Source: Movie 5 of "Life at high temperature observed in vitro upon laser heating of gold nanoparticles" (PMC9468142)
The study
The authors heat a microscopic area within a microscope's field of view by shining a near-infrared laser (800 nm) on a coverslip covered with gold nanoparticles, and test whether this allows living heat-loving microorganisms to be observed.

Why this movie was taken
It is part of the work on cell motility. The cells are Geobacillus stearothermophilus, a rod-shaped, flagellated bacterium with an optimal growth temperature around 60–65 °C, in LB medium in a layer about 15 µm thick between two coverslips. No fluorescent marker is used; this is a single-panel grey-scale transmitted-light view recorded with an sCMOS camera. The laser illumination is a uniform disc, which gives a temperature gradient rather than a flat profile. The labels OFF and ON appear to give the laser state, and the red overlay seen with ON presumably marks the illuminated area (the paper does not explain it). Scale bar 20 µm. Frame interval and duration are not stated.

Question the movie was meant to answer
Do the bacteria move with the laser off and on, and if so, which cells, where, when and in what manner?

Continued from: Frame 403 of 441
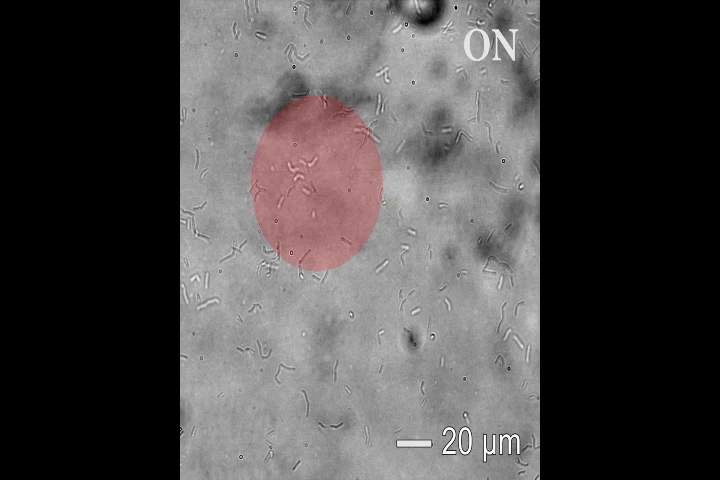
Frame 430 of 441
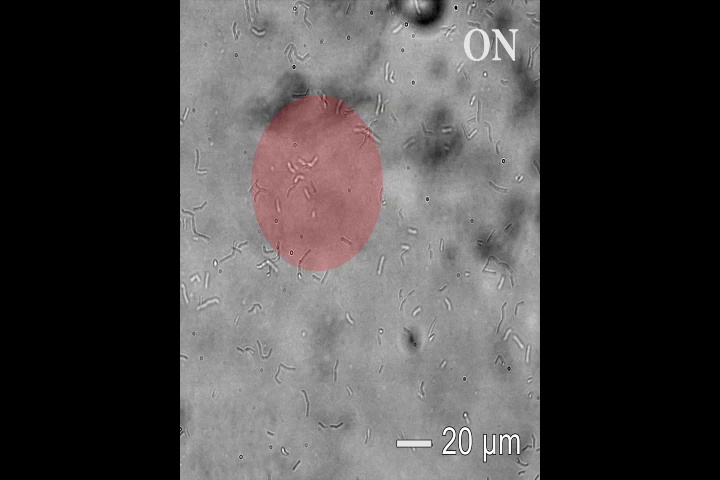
Free cells still make slow trips, and the spinning pair moves on by half a turn. Right of the disc, the short rod tips end-on, lies upright, and from about frame 409 advances some 12 µm lengthwise in ten frames, then drifts a few micrometres farther; it had only paused and was not stuck. To the upper right, the angular pair's corner swings from up to left, halts there for about fifteen frames, then turns down, keeping its old sense. A motor that stalls and restarts against a sticky surface would do this.

At the far left, what is probably one short rod advances about 17 µm toward the heat in small steps, ending nearly end-on against the arm tip of the fixed group outside the disc's lower left. It turns level, upright and end-on as it goes, so diffusion or a slow local flow fits it better than propulsion. Nearer the disc, a short bent cell or pair meets the lower end of a held rod, then pivots there without leaving. This probably reflects weak sticking; it is not growth of a longer chain.

Inside the disc, two rods below the central group turn gradually and one at the upper edge steepens, but none swims away.

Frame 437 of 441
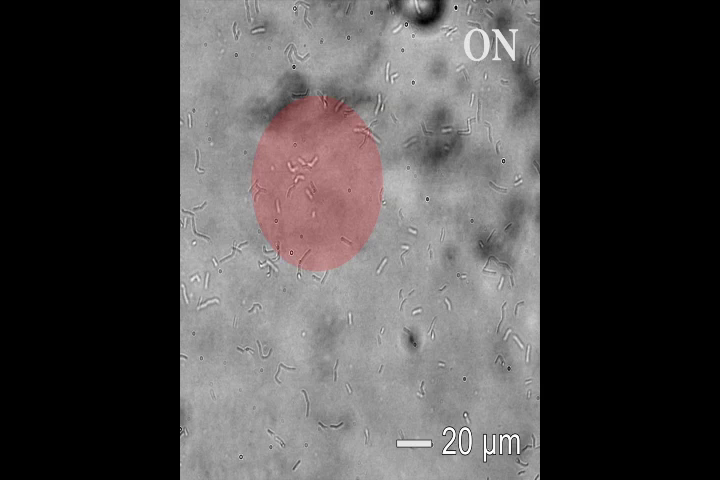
The angular pair to the upper right continues its one-way turning by about 45°, arms together, until one arm lines up with the lower end of the held chain. The stepped shape reflects contact, not growth, and the unchanged sense of rotation agrees with a slow tethered motor.

Other cells outside the disc pivot in both directions, as thermal motion or loose attachment allows. The short rod right of the disc goes from upright to nearly level in one step, then returns to upright over about four frames; after this reorientation it begins to slip lengthwise by a few micrometres. The long rod below the disc swings down, then partly back up. The rod at the tip of the held chain also swings both ways.

At the far left, the rod that reached the fixed group tips to show its length but stays there, so it may be weakly stuck. Well below the disc, two small cells probably drift together. Inside the disc, one member of the central group turns toward its neighbours, but none swims away.

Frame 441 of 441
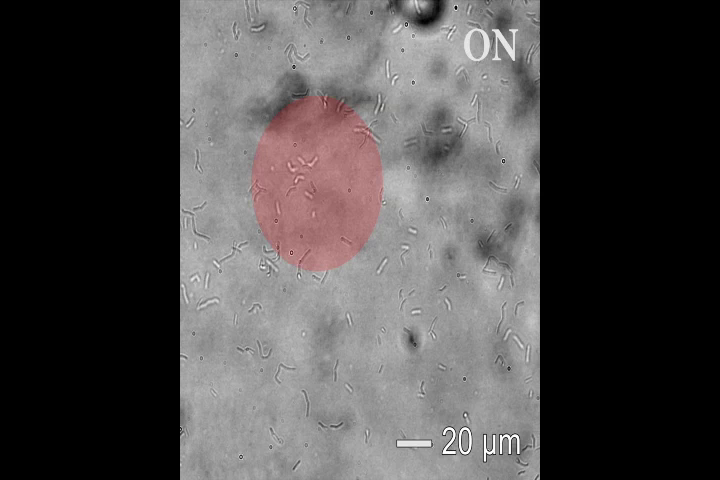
The movie ends with motors probably still working in a few cells around the disc, while the cells held inside it only tilt. To the upper right, the angular pair beside the chain turns roughly 60° further, arms together, always in the sense it has kept through some five turns since settling there; chance would be most unlikely to do this. Its arm no longer lines up with the chain, supporting mere contact. The short rod right of the disc advances about 5 µm lengthwise toward where it came from, swinging slightly.

The rod at the held chain's tip passes through end-on and returns to oblique in four steps, as a suspended or one-pole-stuck rod would under thermal motion. At the fixed group outside the disc's lower left, the visiting rod now lies in line with the arm tip, mimicking a longer chain by adhesion. Inside the disc, rods below the central group change tilt but stay. In this movie heating did bring out swimming, in a minority of cells; those that stay in place may be attached too firmly, lack flagella, or have too little motor power, which these frames cannot separate.

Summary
In flagellated bacteria generally, an ion gradient maintained by respiration drives rotary motors that push the cell [PMC8076557]. *Geobacillus* enzymes work best near 60–65 °C, so local warming could restore swimming. With the laser off (frames 1–102), rods and angular groups sat on the glass, and free cells turned and tilted without propulsion: none moved more than about 8 µm in twelve frames.

Heating began at frame 103 and swimming followed within a few frames. A rod left a pair inside the disc, crossed it, and ran lengthwise tens of micrometres beyond its edge (118–180). Others swam around the disc, outward and inward, on arcs and with reversals (106–250), at roughly 2 µm per frame. A held long rod began to swing, and an angular pair turned about five times in one sense (309–441). Runs became fewer after about frame 250, but one short rod kept swimming on and off to the end.

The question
Yes: the movie shows almost no directed movement with the laser off and clear swimming with it on. The swimmers are a minority of free or newly released rods. Most runs lie outside the disc, within roughly 40–90 µm of its centre. In the first fifty heated frames, motion rose four- to sevenfold in and around the disc but less than twofold farther than about 90 µm from its centre. Lengthwise runs in different directions, past cells that only turn, argue against flow, thermophoresis or faster diffusion, though slow drift may add to some paths. Branching groups in the disc stay held. Real speeds and temperatures are unknown, and there is no second OFF period to show reversibility.

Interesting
Swimming starts almost at once, so the flagella were probably already assembled and only lacked power. Confidence is fair. Timed switching of the laser, flagellar staining and a proton uncoupler such as CCCP would test it.

Free rods leave the disc and are not replaced, while swimming goes on around it. The centre may be too hot: in a companion movie of this study the centre reads about 70 °C and the field is still about 50 °C some 90 µm out. Outward drift or chance are alternatives, and confidence is low. A temperature map with dead cells and beads as controls would help.

The angular pair's one-way turning, with stalls, suggests a motor turning an anchored filament. I am fairly confident, since random turning should reverse. Free cells also join held groups end to end (430–441); membrane staining would show whether such contacts are septa.

